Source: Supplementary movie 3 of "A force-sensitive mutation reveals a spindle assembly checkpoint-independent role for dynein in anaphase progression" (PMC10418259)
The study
The authors make missense mutations in the Drosophila Dynein heavy chain, the motor subunit of cytoplasmic dynein, and test their effects in flies and on purified motors. One mutation, S3372C, changes a single residue in the domain that binds microtubules.

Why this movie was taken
To compare where dynein is during mitosis in live preblastoderm embryos from control mothers (left column) and homozygous S3372C mothers (right column). Top row: merge. Middle row: GFP-Dlic, a dynein light intermediate chain that marks dynein complexes (green in merge). Bottom row: Spc25-RFP, which marks kinetochores (magenta in merge). Single focal plane, spinning disk confocal, one frame every 5 s, played at 10 frames per second. Each column has its own min:s clock. The file opens on a black title card, then shows the movie twice; the second loop pauses and has added arrows. The scale bar length is not given in the caption text available.

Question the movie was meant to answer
Where is dynein during mitosis, relative to the kinetochores, in control and S3372C embryos?

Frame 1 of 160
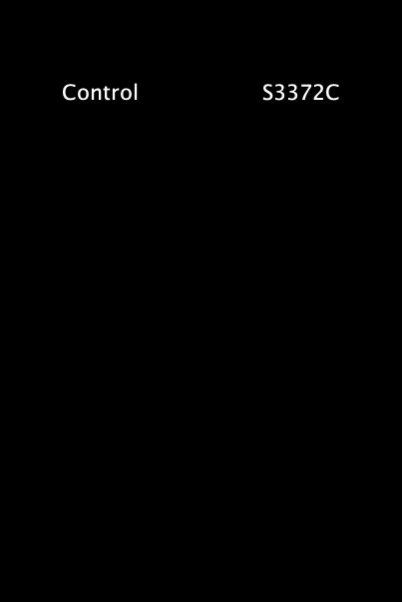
The system is the early Drosophila embryo, a syncytium whose nuclei divide rapidly in shared cytoplasm, using proteins loaded by the mother; that is why the mother's genotype decides which dynein each spindle receives. Cytoplasmic dynein walks toward microtubule minus ends, which are gathered mostly at the spindle poles. From work in flies and other animal cells, dynein helps separate centrosomes and focus poles. It is also recruited to kinetochores, where it helps capture microtubules and, once they attach, carries checkpoint proteins such as Mad2 and the RZZ complex poleward, helping to permit anaphase. GFP-Dlic reports where dynein complexes are, though not whether they are pulling; Spc25-RFP, part of the Ndc80 complex that grips microtubule ends, marks the kinetochores.

S3372C alters the microtubule-binding domain at the tip of dynein's stalk. The comparison can therefore ask whether the mutant motor still reaches kinetochores, and whether it leaves them along the spindle as normal. Failed recruitment would show as kinetochores lacking dynein, whereas failed departure would probably show as dynein persisting there.

The opening frame names the control and S3372C columns but contains no embryo, so neither mitotic stage nor dynein position can be judged yet.

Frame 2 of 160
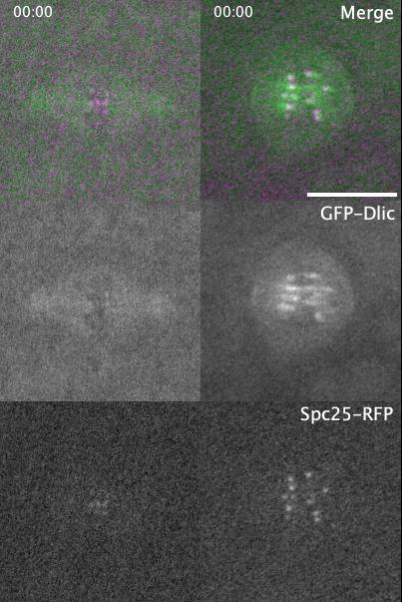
In the S3372C embryo, dynein has reached the kinetochores, which already argues against failed recruitment: GFP-Dlic is concentrated at the Spc25 spots and in short streaks along the spindle axis. The brightest streaks lie between the two loose groups of kinetochores rather than on their poleward sides, so they need not be ordinary kinetochore fibres, which in paired sisters would point outward. A fainter pool of dynein fills the rounded spindle region, set off from the cytoplasm. In the control, dynein is faint on the spindle and slightly richer near both poles, while the tightly clustered kinetochores at the equator sit in a zone with little GFP-Dlic. This looks like metaphase, when in other work dynein has largely left attached kinetochores.

The mutant kinetochores are spread more widely, in two loose groups. They could still be aligning, be sister kinetochores held apart under tension, or be starting to separate; one frame cannot tell. Both clocks read zero, but that does not prove matched stages, so the mutant's kinetochore dynein could reflect an earlier stage rather than failed departure. The control's weaker signal and noisier background also make raw brightness a poor comparison.

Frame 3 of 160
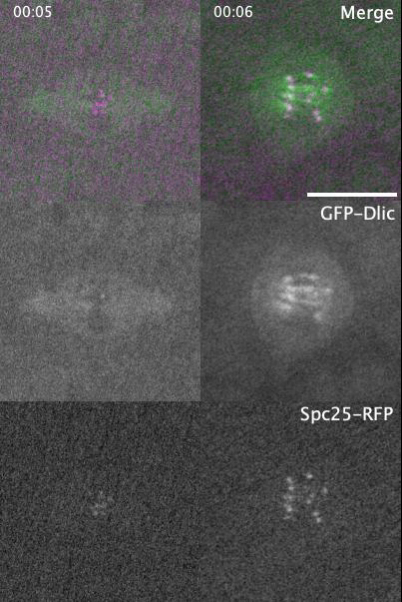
Neither spindle changes stage over these five to six seconds, and the two dynein patterns hold. In the S3372C embryo, GFP-Dlic stays on the kinetochores and the short streaks between and beside them. The two loose groups of Spc25 spots keep nearly the same spacing, with only small shifts of individual kinetochores. Separating sisters would be expected to widen that gap steadily, so this weakens the reading that anaphase has begun and leaves sisters held apart under tension, or chromosomes still aligning, as likelier. The interval is too short to decide.

In the control, dynein still lies along the two half-spindles toward the poles, and the kinetochores remain clustered in the dynein-poor equator. One small GFP-Dlic spot appears beside the Spc25 signal there. It stands well above the noise, so it is probably a little dynein on a metaphase kinetochore: some control dynein can still bind, but only as an isolated, weak spot, unlike the many bright ones in the mutant.

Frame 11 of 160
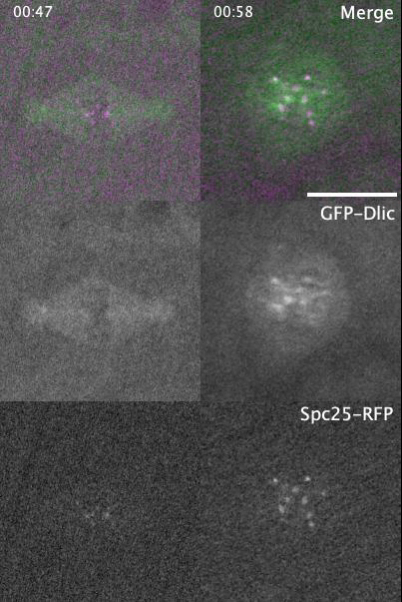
The control embryo is just starting to part its sisters. Its Spc25 signal resolves into two clusters by 0:31, which stay about equally far apart to 0:41, as expected of bioriented sisters under tension; at 0:47 the gap is nearly half as wide again, probably the first step of anaphase. Dynein grows clearer near the poles and the equator remains dynein-poor. At 0:10 two small GFP-Dlic spots sit among the kinetochores, where the film's own arrows mark them; they are gone by 0:15. Control dynein therefore visits metaphase kinetochores only briefly, consistent with loading followed by departure, though movement through the focal plane could also end such a spot.

The S3372C spindle shows no such split at 0:58. Its two columns of Spc25 spots stay about equally far apart until roughly 0:39, then lose their order: one kinetochore drifts inward between the columns, while a facing pair at one flank of the spindle stretches to nearly twice its starting separation. That is not the coordinated poleward movement of separating sisters, so sisters are probably still joined while individual chromosomes shift or tilt.

Dynein persists on many of these kinetochores and on the streaks between them; the streaks are somewhat dimmer and less ordered, perhaps from redistribution, bleaching or focus. Persistence favours delayed removal, but continued loading could look the same.

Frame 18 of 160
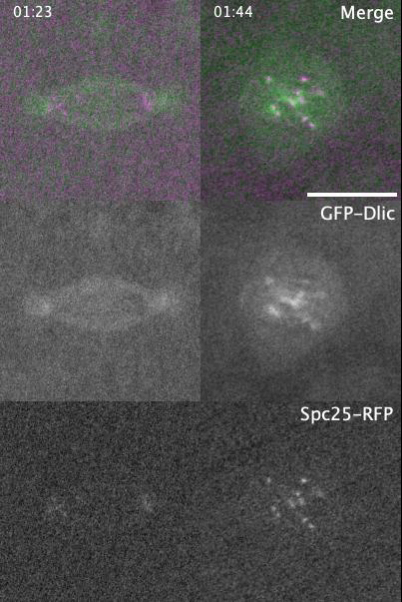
The control embryo is in anaphase. The Spc25 clusters that began to part at about 0:47 move steadily in opposite directions, roughly quadrupling their separation between 0:47 and 1:23, and lie close to the two poles at the end. The poles barely change spacing, so this is mainly chromosome-to-pole movement (anaphase A). Separase has presumably cut the cohesin joining the sisters, after APC/C activation. Dynein forms no bright spots on the travelling kinetochores; it stays enriched at the poles and faintly marks the spindle, which changes from a diamond to a lens shape.

The S3372C chromosomes make no such split by 1:44, despite more elapsed time on their clock. Kinetochores shuffle locally, while dynein remains on many of them and on short streaks near the spindle centre. This fits a delay before anaphase with dynein failing to clear, possibly with the checkpoint still active. Unmatched starting stages remain an alternative, and the checkpoint itself is not labelled.

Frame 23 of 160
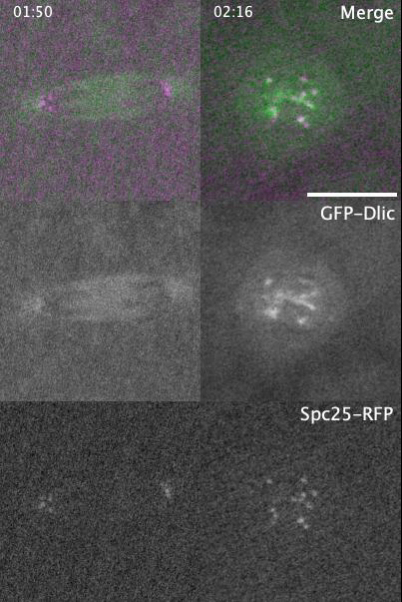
The control embryo has added spindle elongation (anaphase B) to the chromosome-to-pole movement. Between 1:23 and 1:50 its poles move apart and the Spc25 clusters separate further, each staying close to its pole. In other work, sliding of midzone microtubules by kinesin-5 contributes to this, and dynein can pull on astral microtubules in some cells; neither force is visible here. GFP-Dlic becomes more even across the flattening spindle and fainter at the poles, and still forms no bright spots on the kinetochores. Darker gaps just inside each cluster are probably trailing chromosome arms excluding it.

The S3372C embryo remains without anaphase at 2:16. Its kinetochores regroup loosely, with more on one side, but do not travel apart. Dynein stays on many of them and on a bright streak crossing between the groups. If the groups are paired sisters, that streak lies inside the pairs rather than poleward, so it may mark bridging microtubules or misaligned chromosomes' fibres instead of simple poleward streaming.

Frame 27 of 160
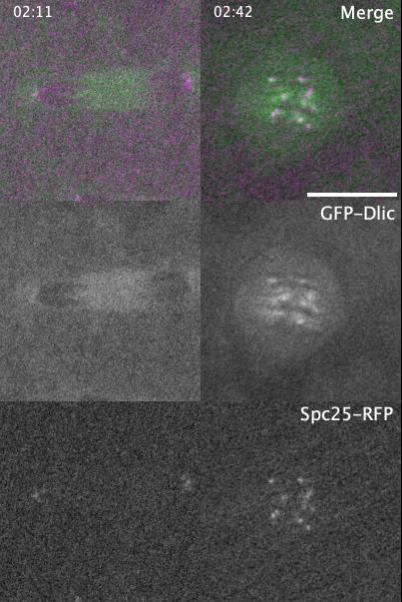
The control embryo has moved into late anaphase or early telophase: its Spc25 clusters travel farther apart between 1:50 and 2:11, with polar dynein just outside them, so the spindle is still elongating. GFP-Dlic on the spindle retreats into a compact block between the daughter chromosome sets, probably on the remaining midzone microtubules or in a spindle-associated pool. The gaps behind each cluster have grown into sharp oval zones without dynein. This supports the earlier reading that chromatin excludes it, and the ovals may now include early nuclear reassembly, though no envelope is labelled.

The S3372C embryo still has no anaphase at 2:42. Its kinetochores regain two loose columns with little change in spacing, and the crossing streak at 2:16 gives way to several roughly parallel dynein streaks along the spindle axis. Better-aligned microtubule bundles, probably including kinetochore fibres, would explain this. Dynein nevertheless remains on many kinetochores, so improved alignment has not cleared it, although proper attachment cannot be confirmed here.

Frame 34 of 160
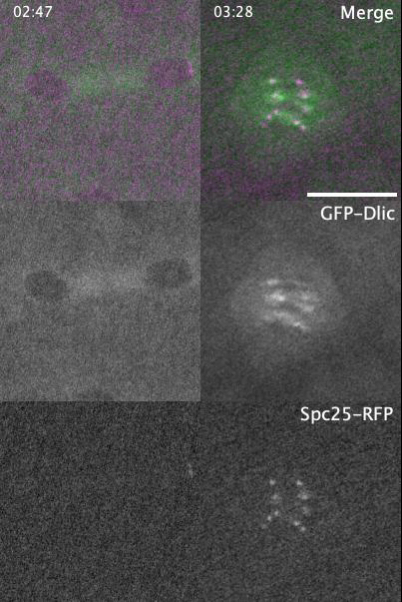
The control embryo is leaving mitosis. Between 2:11 and 2:47 the dynein-free ovals become round, sharply bounded bodies, most simply explained by daughter nuclei re-forming envelopes that keep GFP-Dlic out. Dynein between them dims and thins into a strand as the midzone probably disassembles, and the polar enrichment fades. Spc25 disappears from one daughter by about 2:31 and dwindles to a trace on the other. A neighbouring nucleus loses its Spc25 spot at a similar time, so shutdown of the outer kinetochore is likely, though bleaching and focus may add to the loss. A small dynein spot inside one nucleus from about 2:37 could be cytoplasm trapped in a ring-shaped nucleus.

The S3372C embryo still has no anaphase at 3:28. Its kinetochores settle into two clearer columns at unchanged spacing, fitting bioriented, still-joined sisters. Dynein consolidates into a few thick axial streaks spanning the pairs; some outer kinetochores carry less, so its retention is uneven. Better alignment without clearance strengthens the case for failed dynein departure.

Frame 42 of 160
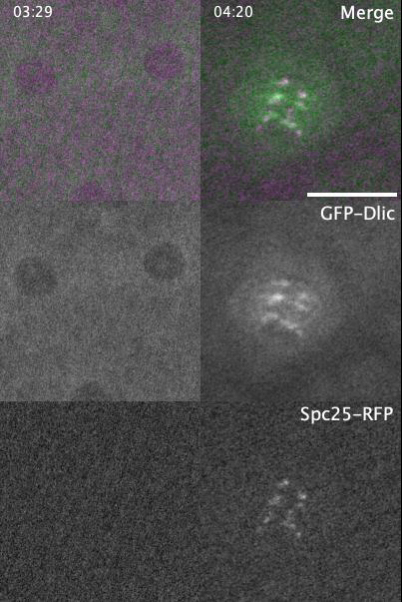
The control embryo has completed its exit from mitosis. The midzone dynein strand fades into the cytoplasm by about 3:24, and the daughter nuclei hardly move apart, so spindle elongation is essentially over. They round up and already swell by about a sixth in diameter, as expected if their envelopes have sealed and import has resumed. The last Spc25 trace is lost by about 3:08. The small dynein spot inside one nucleus also fades, which fits a ring-shaped nucleus closing, though a focus change could do the same.

The S3372C embryo still has no anaphase at 4:20. A late starting stage alone now explains this poorly, since the control went from metaphase to rounded nuclei within about three minutes. One facing pair of mutant kinetochores, at a flank of the spindle, closes steadily from its wide spacing at 3:28 until the two spots merge at about 4:20, and the columns as a whole draw slightly closer and tilt. Sisters cut apart would not be expected to come back together like this, so the pair is probably still joined and is either losing tension or rotating through the focal plane. Dynein stays on this pair as it closes, and on many other kinetochores, but its long axial streaks break into shorter, uneven ones, suggesting that the microtubule bundles carrying it have reoriented.

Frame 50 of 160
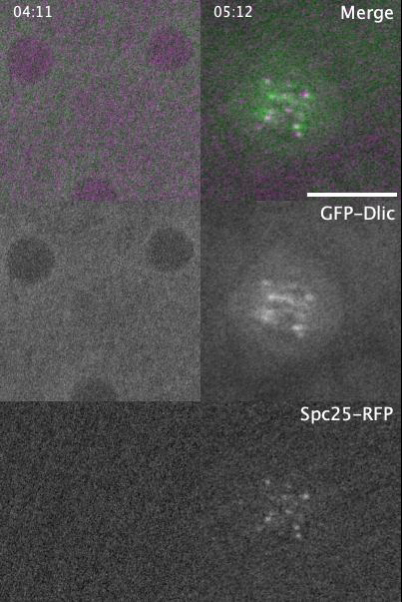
The control embryo is now in interphase: between 3:29 and 4:11 its daughter nuclei swell by roughly 15 percent in diameter while still excluding GFP-Dlic, so their envelopes are probably sealed and importing protein as chromatin decondenses. The small dynein spot inside one nucleus is gone, consistent with its closing into a smooth sphere. The nuclei also drift slightly farther apart, though no spindle is visible between them. No Spc25 spots return.

The S3372C embryo still has no anaphase at 5:12, over five minutes into its clock. The merged flank pair stays a single spot until about 4:39. One bright kinetochore then moves outward and a fainter one reappears behind it from about 4:52, as a joined pair stretching again would look, although the faint partner makes this less certain. The other kinetochores remain scattered across the same width. Dynein regains parallel axial streaks by about 4:39, then stands out more as spots on the outer kinetochores plus a short central streak. These streaks therefore keep reorganising while kinetochore dynein persists. Spc25 spots dim, but GFP-Dlic remains on them; bleaching or focus is likelier than kinetochore disassembly, since the chromosomes have not separated.

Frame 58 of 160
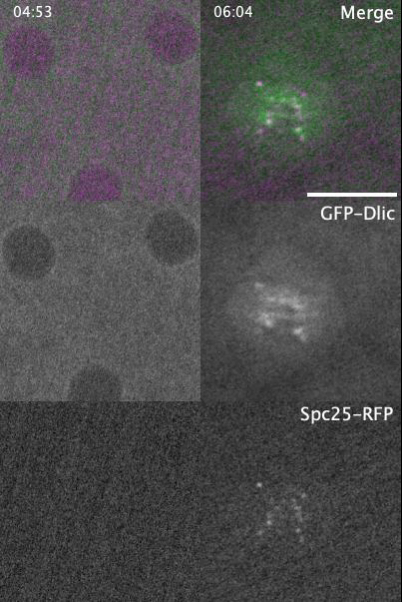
The S3372C embryo is still held before anaphase at 6:04, and dynein still has not left its kinetochores. The scattered Spc25 spots sort back into two loose columns by 5:58, one on each side, with one kinetochore lying apart at the edge. The brightest spots of the columns are about a quarter farther apart than in earlier ordered phases, partly because fewer kinetochores are bright enough to count, while the whole array is no wider than at the start. Separating control sisters moved apart several times as far in less time, so this is more likely renewed alignment and stretching of still-joined sisters than anaphase. GFP-Dlic remains on many of these kinetochores, though a few have little, and again forms several roughly parallel axial streaks between the columns. Alignment has now been lost and regained with dynein present throughout, so misalignment alone is a poor explanation for its retention. Spc25 dims further, most likely through bleaching.

The control embryo continues interphase: its nuclei grow by about another eighth in diameter and still exclude GFP-Dlic, consistent with continued import. All the nuclei in view shift in the same direction, suggesting cytoplasmic flow or embryo drift rather than spindle forces.

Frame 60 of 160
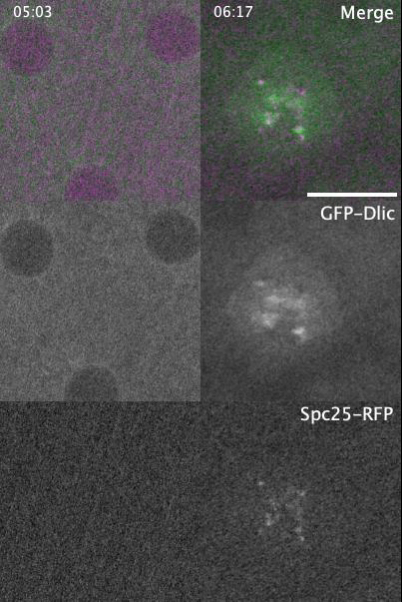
The S3372C embryo remains before anaphase at 6:17. Its Spc25 groups stay about the same distance apart, although the kinetochores on one side become less neatly lined up, so the sisters are probably still joined.

Dynein on the spindle fibres changes faster than the kinetochores move. Within about 13 seconds, the parallel GFP-Dlic streaks between the groups bend and break up, leaving one clear axial streak and short patches at the kinetochores. The microtubule bundles have probably shifted or tilted out of focus, though dynein redistributing along them would look similar. Kinetochore dynein persists through this change but remains uneven: it is strong on kinetochores along one edge of both groups, while at least one Spc25 spot near the opposite edge carries little. Retention therefore does not depend on well-ordered streaks.

The control embryo remains in interphase, its nuclei still excluding GFP-Dlic, with at most slight further growth.

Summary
In syncytial Drosophila embryos, spindles form from maternally loaded proteins. In other work, dynein loads onto kinetochores early, then moves poleward along attached microtubules, helping to silence the checkpoint. The control starts in apparent metaphase, with GFP-Dlic along the half-spindles, enriched toward the poles and scarce at the clustered kinetochores apart from small spots that last seconds (0:05–0:10). Its Spc25 clusters begin to part at about 0:47 and near the poles by 1:23; the spindle then elongates until about 2:11. Dynein retreats to a central block as chromatin regions exclude it, and by 2:47 these are rounded bodies, probably re-forming nuclei. Spc25 is lost by about 3:08, and the nuclei swell about 1.6-fold in diameter by 5:03.

The S3372C embryo never enters anaphase through 6:17. Its kinetochores gain and lose alignment in two loose groups. One facing pair stretches, closes until its spots merge at about 4:20, then probably reopens, so sisters probably remain joined. Dynein stays on many kinetochores and on axial streaks that repeatedly form and break up. The mutant motor therefore reaches kinetochores but seems not to clear them, probably alongside an active checkpoint.

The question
The movie answers where dynein is clearly for these two embryos, but explains why only partly. In the control, dynein lies on the spindle and toward the poles. It appears at metaphase kinetochores only as the brief spots the authors mark with arrows (frames 3–4), with no sustained bright kinetochore signal in metaphase or anaphase (frame 10 shows metaphase best, frame 18 anaphase). In S3372C, dynein coincides with many kinetochores and nearby axial streaks throughout (frames 2–60, especially 11, 27, 42 and 60), although unevenly.

Recruitment therefore works in the mutant. Persistence through more than six minutes fits failed departure, but continued loading during arrest could look the same. Control prometaphase is not shown, starting stages may differ, brightness is not directly comparable, and each genotype is represented by one embryo here.

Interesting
First, the S3372C embryo stays before anaphase for over six minutes, while the control goes from metaphase to rounded nuclei in about three. I am confident of the delay: in the paper's microtubule and centrosome movies, too, control spindles divide while a mutant spindle stays undivided, in one case for 11 minutes. The cause is less certain. Depleting Spindly, the adaptor that brings dynein to kinetochores, also arrests most early fly embryos in metaphase (PMC6027351), so a kinetochore role is plausible. Because embryos lacking Mad2 normally divide well (PMC6027351), removing Mad2 from the mutant would be a clean test of whether the checkpoint maintains the delay; imaging Mad2 and Cyclin B would complement it.

Second, the brightest mutant dynein streaks run between the two kinetochore groups, not poleward of them, and reorganise within seconds. They could be bridging fibres, fibres of misaligned chromosomes, or stalled dynein on kinetochore microtubules; my confidence is low. In the paper's GFP-Rod movie, Rod, part of the complex that recruits dynein, is likewise concentrated in bright axial streaks in S3372C, while in the control it marks discrete kinetochores, so motor and recruiter may be held together. Imaging tubulin in three dimensions, with photobleaching of GFP-Dlic, would show which structure carries dynein and whether it exchanges.

Third, mutant dynein fills a rounded region and shows no clear polar enrichment, unlike the control. It might move poleward poorly, or the poles may lie out of focus or be malformed: in the paper's microtubule movie the mutant spindle is a blunt barrel. Confidence is moderate for the pattern and low for the cause. Centrosome and tubulin markers in z-stacks, plus a control arrested in metaphase, would separate transport from stage and focus.

